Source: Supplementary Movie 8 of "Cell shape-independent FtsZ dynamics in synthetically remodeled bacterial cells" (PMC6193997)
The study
The authors grow Escherichia coli in micron-sized holes moulded in agarose, so that the cells take on unnatural shapes, and image FtsZ at midcell. Two drugs make this possible: A22, which disrupts MreB and so the rod shape, and cephalexin, which blocks division. In normal rod-shaped cells FtsZ forms a ring at midcell.

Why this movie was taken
It is a close-up of one corner of a living, drug-treated cell in a rectangular hole. The cell stands upright, so the view is along its long axis onto the division plane. The single grey channel is FtsZ-mCitrine, made from a plasmid at about 30% of total FtsZ alongside native FtsZ; brighter means more labelled FtsZ. One panel, 59 frames, no printed clock. The methods give 2 s intervals for time-lapses used for kymographs, probably including this one; the exact microscope mode is not stated for this file. Room temperature. Scale bar (white, top) 1 µm.

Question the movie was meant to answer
How does the FtsZ-mCitrine signal behave over time at and beside a cell corner?

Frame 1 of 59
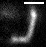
FtsZ, the bacterial tubulin homologue, is lining the inner membrane around one corner of this cell's division plane. FtsZ binds GTP and polymerises into short protofilaments, which FtsA and ZipA tether to the membrane. Hydrolysis drives subunit turnover, and in rod-shaped E. coli and B. subtilis filaments treadmill around the ring, gaining subunits at one end and losing them at the other, helping to direct septal wall synthesis. Here A22 has removed MreB's control of the rod shape and cephalexin blocks septal synthesis through FtsI, so FtsZ can be watched on a wall that should not constrict. The experiment asks whether filaments that normally follow a smooth circle can assemble, persist and move where the membrane bends sharply.

At this moment FtsZ-mCitrine forms a continuous but uneven band along both sides and through the rounded corner, so the bend does not exclude it. The densest cluster sits on the longer arm, over 1 µm from the corner, with two weaker patches on the other side. These are probably groups of overlapping filaments, since the band's roughly 0.25 µm width is near the optical limit and hides single ones. The faint interior haze is probably unassembled or out-of-focus FtsZ. One frame cannot show whether the clusters move.

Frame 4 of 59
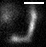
FtsZ is redistributing along the membrane within seconds, so the clusters are dynamic assemblies. On the longer arm, the dense cluster farthest from the corner dims with little displacement, while FtsZ-mCitrine builds up about 0.5 µm closer to the corner and becomes the brightest site. Both sites are bright together partway through, which suggests loss at one and growth at another more than one cluster sliding the whole way. If frames are 2 s apart, such a slide would need roughly 90 nm/s, well above the 20–40 nm/s typical of FtsZ treadmilling in rod-shaped cells. Treadmilling filaments exchanging subunits with the cytoplasm could produce this pattern, but direction is not yet clear.

On the other side, the patch nearest the corner fades while the outer one persists. FtsZ still lines the bend, more weakly than the main clusters. The diffuse interior patch strengthens, probably mobile or out-of-focus FtsZ; it is not evidence of release from the wall.

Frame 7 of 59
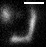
FtsZ is evening out along the wall, and its density at the bend is rising. On the longer arm, the outer cluster fades and the sharp peak nearer the corner broadens into a lower stretch. Its maximum ends about 0.2 µm farther from the corner, near 30 nm/s if frames are 2 s apart. That fits treadmilling, but growth between two fading clusters would look the same, so direction remains open. Over the same frames, FtsZ-mCitrine gradually strengthens at the corner and fills in the short side beside its persistent outer patch. Filaments probably assemble or arrive here, so strong curvature does not prevent accumulation.

The interior patch brightens steadily and tightens to roughly half a micron. My earlier reading of unassembled FtsZ now looks unlikely, since free subunits would disperse in well under a second. It is more probably an assembly, perhaps on membrane above or below focus, either growing or moving into focus.

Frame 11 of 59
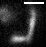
FtsZ on the short side is gathering closer to the corner, while the bend stays occupied. The outer patch there brightens and spreads inward, its densest part shifting about 0.1 µm toward the corner while its outer edge stays nearly in place. At 2 s per frame that is roughly 15 nm/s, no faster than treadmilling. With the outer edge fixed, though, filament addition on the corner side explains it as well as movement of a whole cluster. FtsZ-mCitrine in the bend stops rising and holds nearly level, gaining only where it joins the growing short-side cluster, so this cluster has not visibly passed through. On the longer arm, the dense stretch briefly extends toward the corner and then recedes, leaving little net change and no clear direction.

The interior patch fades and broadens over several frames, and its remaining signal lies farther from the long arm. Filaments there may be disassembling or dispersing, but an intact assembly leaving focus would also dim and blur. Its slow loss again argues against free subunits.

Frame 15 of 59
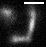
FtsZ is extending its dense stretch on the longer arm toward the corner while the short-side cluster thins. FtsZ-mCitrine first condenses into a compact peak about 0.7 µm from the corner, then fills in on the corner side by about 0.1 µm over the last two frames, while its outer edge barely moves. At 2 s per frame that front advances near 30 nm/s, within the treadmilling range; growth of filaments at one end would do this, and so would new filaments binding just ahead.

On the short side, the cluster dims as a whole and breaks into weaker spots, as overlapping filaments would if they lost subunits, and by the end its outer spot is again the densest. The earlier inward shift therefore leaves no cluster at the bend. FtsZ there rises very slightly and slips back, so passage around the corner is not shown.

The interior patch re-forms within seconds, tightening and shifting slightly toward the longer arm. It was therefore not permanently lost: filaments are probably reassembling there or returning to focus, perhaps on another stretch of membrane outside the focal plane.

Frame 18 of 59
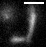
FtsZ is thinning at the bend while its dense stretch on the longer arm shifts away from the corner, so the advance described in the last note was not sustained. FtsZ-mCitrine first stays concentrated where it was, then over the last two frames falls on the corner side while the outer wall holds or brightens a little, moving the densest region about 0.25 µm outward. At 2 s per frame that is near 60 nm/s, above typical treadmilling, and the outer wall already held some FtsZ. Net subunit loss near the corner with assembly farther out is therefore more likely than one cluster travelling.

On the short side, the weaker spots merge into a more compact cluster, now separated from the longer arm by a dim stretch. Some FtsZ remains at the bend, so the band is depleted there, probably by filament turnover, without being cleared. No cluster visibly crosses the corner.

The interior patch fades again, leaving a faint spot nearer the short side; disassembly and loss of focus both remain possible.

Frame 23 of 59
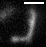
FtsZ is repopulating the bend, so the thinning in the last note was temporary and this curvature is no lasting barrier to assembly. FtsZ-mCitrine first fills in beside the short-side cluster and into the corner, then strengthens on the adjoining longer arm, making the band continuous again. Filaments could be extending around the bend from the short side, but local assembly from the cytoplasm would give the same order, and no discrete cluster can be followed through.

On the longer arm, FtsZ is lost from the outer wall while the densest region settles about 0.1 µm closer to the corner. At 2 s per frame that is roughly 10 nm/s, slower than typical treadmilling, so loss on one flank and growth on the other of a cluster that mostly stays put is the simpler reading. The short-side cluster weakens and splits, its outer part staying in place.

The interior patch dims over a few frames, brightens briefly farther from the longer arm, and has dimmed again by the end, which suggests short-lived assembly at a new site or a different structure passing through focus.

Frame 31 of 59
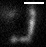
FtsZ is building up and then spreading along the longer arm from a cluster that stays put. FtsZ-mCitrine condenses into a compact peak over the first few frames without clear displacement, then loses height as its corner side fills in by roughly 0.25 µm. At 2 s per frame that front advances near 25-30 nm/s, within the treadmilling range, and more slowly than the earlier jumps. The outer side of the cluster hardly moves, so filaments growing from one end, or new ones binding next to it, explain this better than a whole cluster travelling. A separate cluster also gathers at the arm's outer end.

On the short side, a second cluster forms between the persistent outer patch and the corner, then broadens toward the bend. FtsZ there dims partway through and partly recovers, with dense stretches now on both flanks but no cluster seen crossing.

The interior patch disperses and re-forms nearer the longer arm, so it may be a changing assembly, though focus could still contribute.

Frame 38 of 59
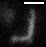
FtsZ is dispersing from its main cluster on the longer arm into a more even band that now continues through the bend. The arm's outer-end cluster goes first, within a few frames, while the main cluster stays compact and in place. FtsZ-mCitrine then falls by about a third at the main cluster as the wall nearer the corner gains. For one frame the densest point lies about 0.5 µm closer to the corner, then it returns about halfway, so the net shift is only about 0.2 µm within a nearly flat band. The jump takes about two frames, which at 2 s per frame is over 100 nm/s and far too fast for treadmilling. Subunit loss at the old cluster with assembly nearer the corner is more likely than a travelling cluster.

By the end, the bend is nearly as dense as its flanks, and on the short side FtsZ bridges the gap between the two clusters. Filaments may be extending around the corner, but local assembly would look the same. The lower peak brightness could include some bleaching, which would not explain the redistribution.

The interior patch strengthens, contracts away from the longer arm, then fades, again leaving focus and turnover unresolved.

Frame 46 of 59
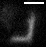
FtsZ briefly concentrates in the bend itself, then spreads back into a nearly even band. On the longer arm, FtsZ-mCitrine first gathers into a compact cluster about 0.2 µm farther out than the earlier density, while a second dense region builds at the corner and the wall between them thins. This arm cluster sits within about 0.1 µm of the one that dispersed before, so filaments are probably reassembling at a favoured site. The corner density stays in place for a few frames, so filaments can assemble and persist at this curvature, at least for seconds. The outer cluster then loses height and the gap refills, probably by filaments extending from either flank or binding locally; no single direction of treadmilling can be read.

The outermost stretch of the longer arm loses FtsZ, and the short side becomes more uniform as its outer patch stops standing out. No cluster is seen to travel from one side to the other, so continuity around the bend still does not demonstrate passage.

The interior patch breaks up, re-forms weakly for two or three frames nearer the short side, and fades, with its cause still unresolved.

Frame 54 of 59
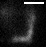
FtsZ on the longer arm shifts toward the corner in the movie's clearest directional change so far. FtsZ-mCitrine is lost first from the outer side of the dense stretch while the bend stays filled. The densest part then moves inward, the bend thins for about two frames as it approaches, and by the end the density runs into the bend as the corner refills. The peak shifts about 0.4 µm over these eight intervals and the outer flank follows, both near 25-30 nm/s if frames are 2 s apart. That fits treadmilling: filaments adding subunits on the corner side and losing them on the outer side. Because the peak steps inward between two frames and broadens along the way, staggered assembly and loss by separate filaments could still mimic it. A weak signal has begun to refill the outer wall by the end.

FtsZ enters or forms in the curved part, but nothing shows this cluster continuing onto the short side. There, FtsZ is lost from the outer patch and remains concentrated nearer the corner, probably as a separate cluster. The interior patch almost disappears midway and returns faintly, mostly farther from the longer arm.

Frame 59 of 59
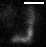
FtsZ nearly stops advancing along the longer arm and condenses into a compact cluster just beside the bend, so the inward shift in the last note does not carry on through the corner. FtsZ-mCitrine stays dense there, its peak creeping by 0.05 µm at most, while the wall behind it thins and a weak stretch persists farther out, spreading toward the arm's outer end. Filaments are probably being lost between the two sites. The outer stretch may be newly bound filaments, but the band there is also broader than before while the part near the corner is not, so FtsZ out of the focal plane could contribute. The bend dims slightly but stays continuous with the short side, whose inner cluster barely moves, so turnover in place explains this better than passage.

The interior patch re-forms over about two frames, its centre shifts away from the longer arm, and it is nearly gone by the end, with assembly and focus still not separable.

Across the movie, FtsZ repeatedly occupies, thins and refills this corner within seconds. A bend of roughly 0.3 µm radius, tighter than the 0.5 µm or so of a normal rod, therefore permits dynamic assembly. The arm's densest site mostly stays put and shifts steadily only late on; that shift fits treadmilling, but no cluster is followed around the bend.

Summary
FtsZ polymerises into short filaments tethered to the inner membrane, and GTP hydrolysis keeps their subunits turning over; FRAP in other work puts Z-ring turnover at 10–30 s (PMC2938336). In other work, rod-shaped cells show these filaments treadmilling around midcell at about 20–40 nm/s (PMC7840769). Here, with MreB disrupted and division blocked, FtsZ lines both walls and the corner throughout, as an uneven band whose dense clusters change within seconds. Assuming 2 s per frame (about 116 s in all), the longer arm's outer cluster gives way to one nearer the corner by frame 4 (6 s). From frame 7 to 35 (12–68 s) the arm's densest site stays about 0.7 µm from the corner, growing, spreading and shrinking with almost no net drift. FtsZ thins at the bend around frame 18 (34 s), refills it by frame 23 (44 s), forms a nearly even band by frame 38 (74 s) and briefly concentrates in the bend around frames 42–43 (82–84 s), while the old arm site re-forms. FtsZ density on the longer arm then shifts steadily cornerward by frame 54 (106 s) and ends as a compact cluster beside the bend (116 s). The band's signal falls by about half overall, probably partly through bleaching, which cannot explain the local rises.

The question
The movie answers this partly. It shows clearly that FtsZ occupies the corner and is dynamic there: the band covers the bend in frame 1, thins by frame 18, refills by frame 23, and is nearly as dense as its flanks in frame 38. The bend's radius is about 0.3 µm, so it is tighter than a normal rod's cross-section but not an extreme angle. Beside the corner, the signal behaves in two ways: for most of the first minute clusters form, spread and fade in place, and in frames 45–54 the arm's dense stretch moves toward the corner at 25–30 nm/s if the interval is 2 s, with its outer flank following, which fits treadmilling. The movie does not show whether filaments travel around the corner: no cluster is followed from one wall to the other, and local assembly and loss could explain the refilling. Without a flat-walled or round-cell comparison, it cannot show whether curvature changes the dynamics.

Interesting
1. FtsZ density sometimes relocates at an apparent 60 to over 100 nm/s (frames 1–4, 16–18, 35–37), faster than usual treadmilling. Separate filament groups probably assemble and disassemble in sequence. I am moderately sure, given the assumed interval. Single-molecule tracking of FtsZ, with a GTPase-impaired mutant for comparison, would test this.

2. A diffuse patch away from the wall repeatedly brightens and fades over seconds (strongest in frame 7, nearly gone by 59). It could be FtsZ on membrane outside the focal plane, or an assembly off the division plane. Several reshaped cells in the study's Supplementary Movie 10 also hold bright FtsZ bodies in their interior, so this is not peculiar to this cell. Free subunits are unlikely; focus changes remain possible, so confidence is low. Fast z-stacks with a membrane dye would decide.

3. Two sites hold FtsZ repeatedly: one on the longer arm about 0.7 µm from the corner (most of frames 7–35, again at 41–45) and the short side's outer patch, which dims and recovers nearly in place before losing prominence after frame 38. Treadmilling filaments should move on, so these may be favoured anchoring sites where filaments turn over, or, for the outer patch, simply where the wall leaves focus. I am unsure; imaging FtsA or ZipA together with the whole perimeter would help.

